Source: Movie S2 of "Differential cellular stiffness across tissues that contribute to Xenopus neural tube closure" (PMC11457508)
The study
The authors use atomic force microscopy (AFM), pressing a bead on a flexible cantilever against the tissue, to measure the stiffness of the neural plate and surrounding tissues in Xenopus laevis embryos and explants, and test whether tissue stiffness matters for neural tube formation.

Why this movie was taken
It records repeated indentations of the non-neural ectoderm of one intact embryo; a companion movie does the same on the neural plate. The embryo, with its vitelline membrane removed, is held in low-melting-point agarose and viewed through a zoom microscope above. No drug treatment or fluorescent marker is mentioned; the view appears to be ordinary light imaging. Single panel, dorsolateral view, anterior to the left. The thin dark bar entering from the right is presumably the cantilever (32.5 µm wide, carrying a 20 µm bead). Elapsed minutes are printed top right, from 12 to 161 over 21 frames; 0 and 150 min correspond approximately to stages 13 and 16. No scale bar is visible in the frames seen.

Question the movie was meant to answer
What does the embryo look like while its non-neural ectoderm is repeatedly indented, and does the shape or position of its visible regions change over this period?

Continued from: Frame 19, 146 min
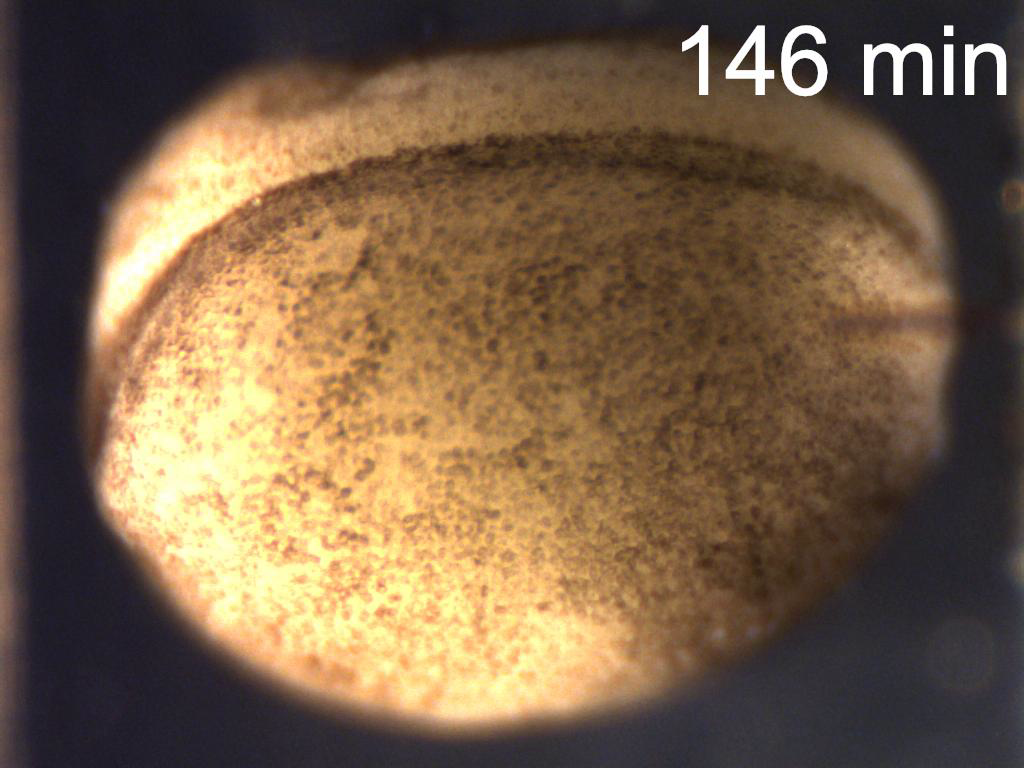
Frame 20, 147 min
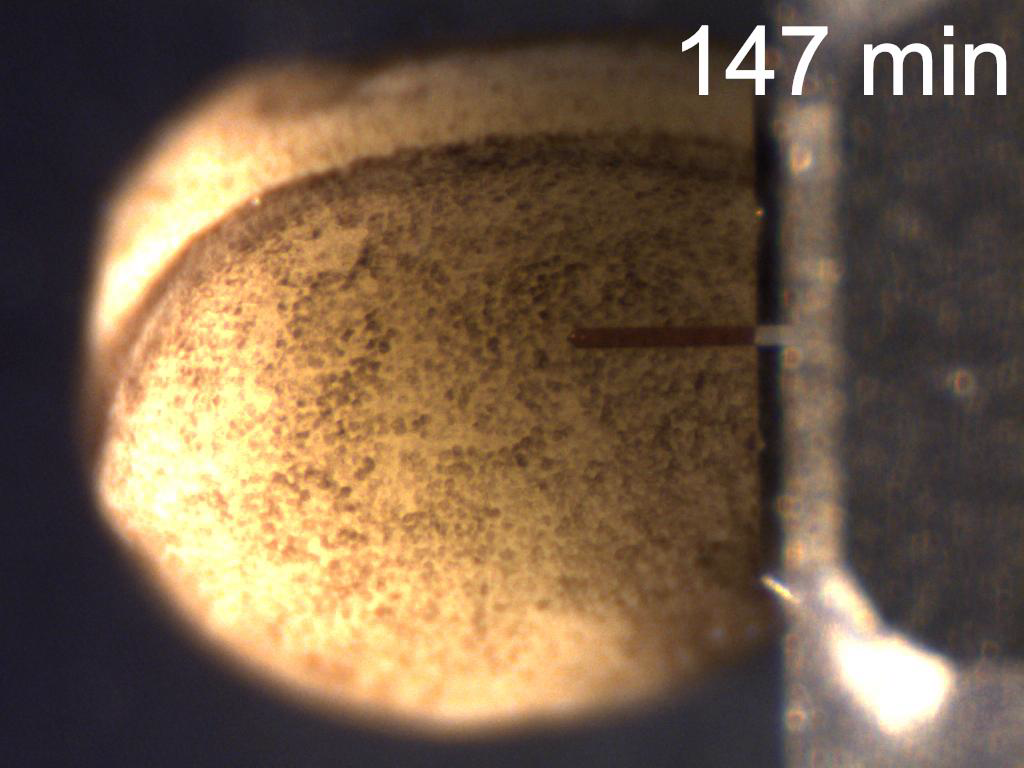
The embryo shows no clear tissue movement over this minute. The pale mid-flank cluster and the dark cell groups ventral to it hold their positions as the probe returns for another round. At about 2 µm/min, a minute of normal advance would be barely detectable, so this does not show that movement stops while the probe is lowered; it shows only that the sheet is not visibly dragged. An indentation lasting seconds would probably test mainly the short-term resistance of cortex, junctions and underlying layers. Movement over tens of minutes also depends on slower cell rearrangement and viscous flow.

The tip lies over flank epidermis just ventral to the darker round patch, well away from the pigmented strip. With the mid-flank back in focus, its cells form a continuous mosaic with no tear or pit around the tip, further evidence that earlier rounds left no lasting damage. The strip persists but looks softer, so its crispness at 146 min was partly focus, not new compaction.

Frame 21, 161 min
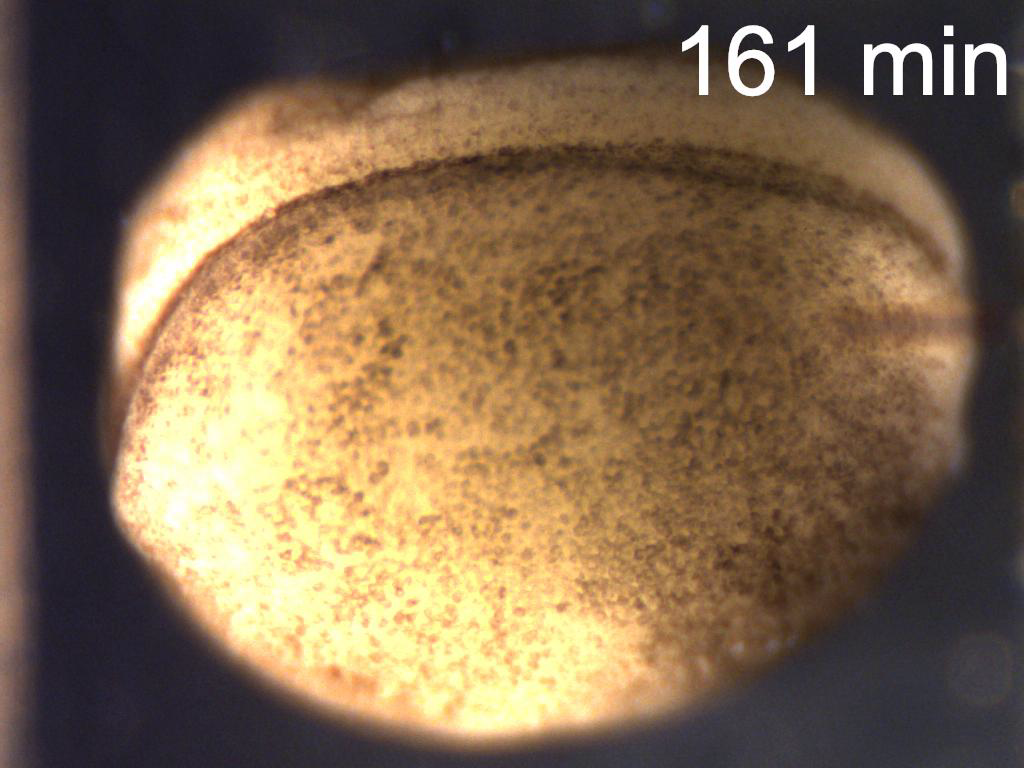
The flank ectoderm is intact after the final round and is still advancing dorsally at nearly its earlier pace. The whole embryo shifted posteriorly and ventrally, which hides this on first sight. After allowing for it, the pale cluster and darker round patch rose about 25 µm and the dark row less than half as much. With the probe lifted, the pigmented strip again runs beside the row and around the posterior end, and the previously covered flank shows no obvious tear or pit, though soft focus could hide a shallow dent. Anteriorly the flank lip now overhangs the brown margin with a notch in the outline, consistent with a raised left anterior fold. A shadowed dip in the anterior dorsal outline, already visible by 86 min, may be relief on the far side, but its depth is unclear.

Across the movie, tissue spanning the dark row narrowed steadily from about 400 to 160 µm, assuming a round cross-section, and lengthened by more than a third, while the embryo stayed ovoid. This is probably the neural plate converging and extending on its midline. The mid-flank epidermis moved dorsally with little narrowing and stretched by a similar proportion, so its surface expanded. A slow roll may have added to its rise but cannot explain these strains. Repeated probing did not visibly disrupt the sheet, but stiffness itself requires the force curves.

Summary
During Xenopus neurulation, the neural plate narrows, lengthens and folds while the future epidermis is drawn dorsally; actomyosin, adhesion and underlying tissues set how easily each sheet deforms. This movie covers about stage 13 to just past stage 16.

At 12 min the embryo is a smooth ovoid. A row of dark cells, probably the dorsal midline, separates a paler dorsal band from speckled ectoderm; the two plate halves probably flank it. From 12 to 161 min tissue on both sides of this row converges steadily, from about 400 to 160 µm across (assuming a round cross-section), and lengthens by more than a third. By 116 min the left half is a compact dark strip. The flank rises at a steady 2 µm/min or so after 27 min, and its surface expands. From 131 min the anterior flank edge forms a lip, suggesting a rising left fold. The embryo's outline does not lengthen. Repeated probing (for example 57 and 133 min) leaves no visible tear or lasting pit.

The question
The movie answers this largely. It shows an intact, ovoid embryo whose surface is probed on the flank, well ventral to the dark row and strip (27, 57, 133 and 147 min). Its regions do change: comparing probe-lifted frames at 12, 116 and 161 min, the flank lies more dorsally, the dorsal zone is less than half as wide, and a compact pigmented strip and anterior relief have appeared. Change within a round (131–133 and 146–147 min) is too small to detect, as expected at this pace. One oblique view cannot fully separate the flank's rise from a slow roll, or show tissue beyond the horizon. Tissue moved and the tip was repositioned, so successive rounds need not have sampled identical cells. Stiffness cannot be read from these images.

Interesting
1. Convergence is centred on the dark row, with both sides shrinking to about 40% of their starting width (12–161 min). The companion dorsal movie shows a similar total width of converging tissue at about 85 min, with a dark midline within it, so the row is probably the midline rather than the plate edge (moderate to high confidence). Far-side widths near the horizon are less certain. A plate marker such as Sox2 would settle it.

2. The flank epidermis stretches by about a third anteroposteriorly while hardly narrowing. This fits a passive sheet pulled by the plate, as reported in Xenopus (PMC9340557), rather than one pushing or crowding against it (moderate confidence). Force cannot be seen here; laser cuts at the plate edge would test it.

3. The flank's rise is larger than half of the convergence requires. If the plate converges symmetrically, the embryo probably also rolled by roughly 8–13° (low to moderate confidence). Tracking cells from two angles would test this.

4. The anterior fold gains relief (131–161 min) before any tall trunk fold is visible in this view (moderate confidence, as lighting and tilt contribute). Three-dimensional imaging of unprobed and probed siblings would test whether probing affects it.

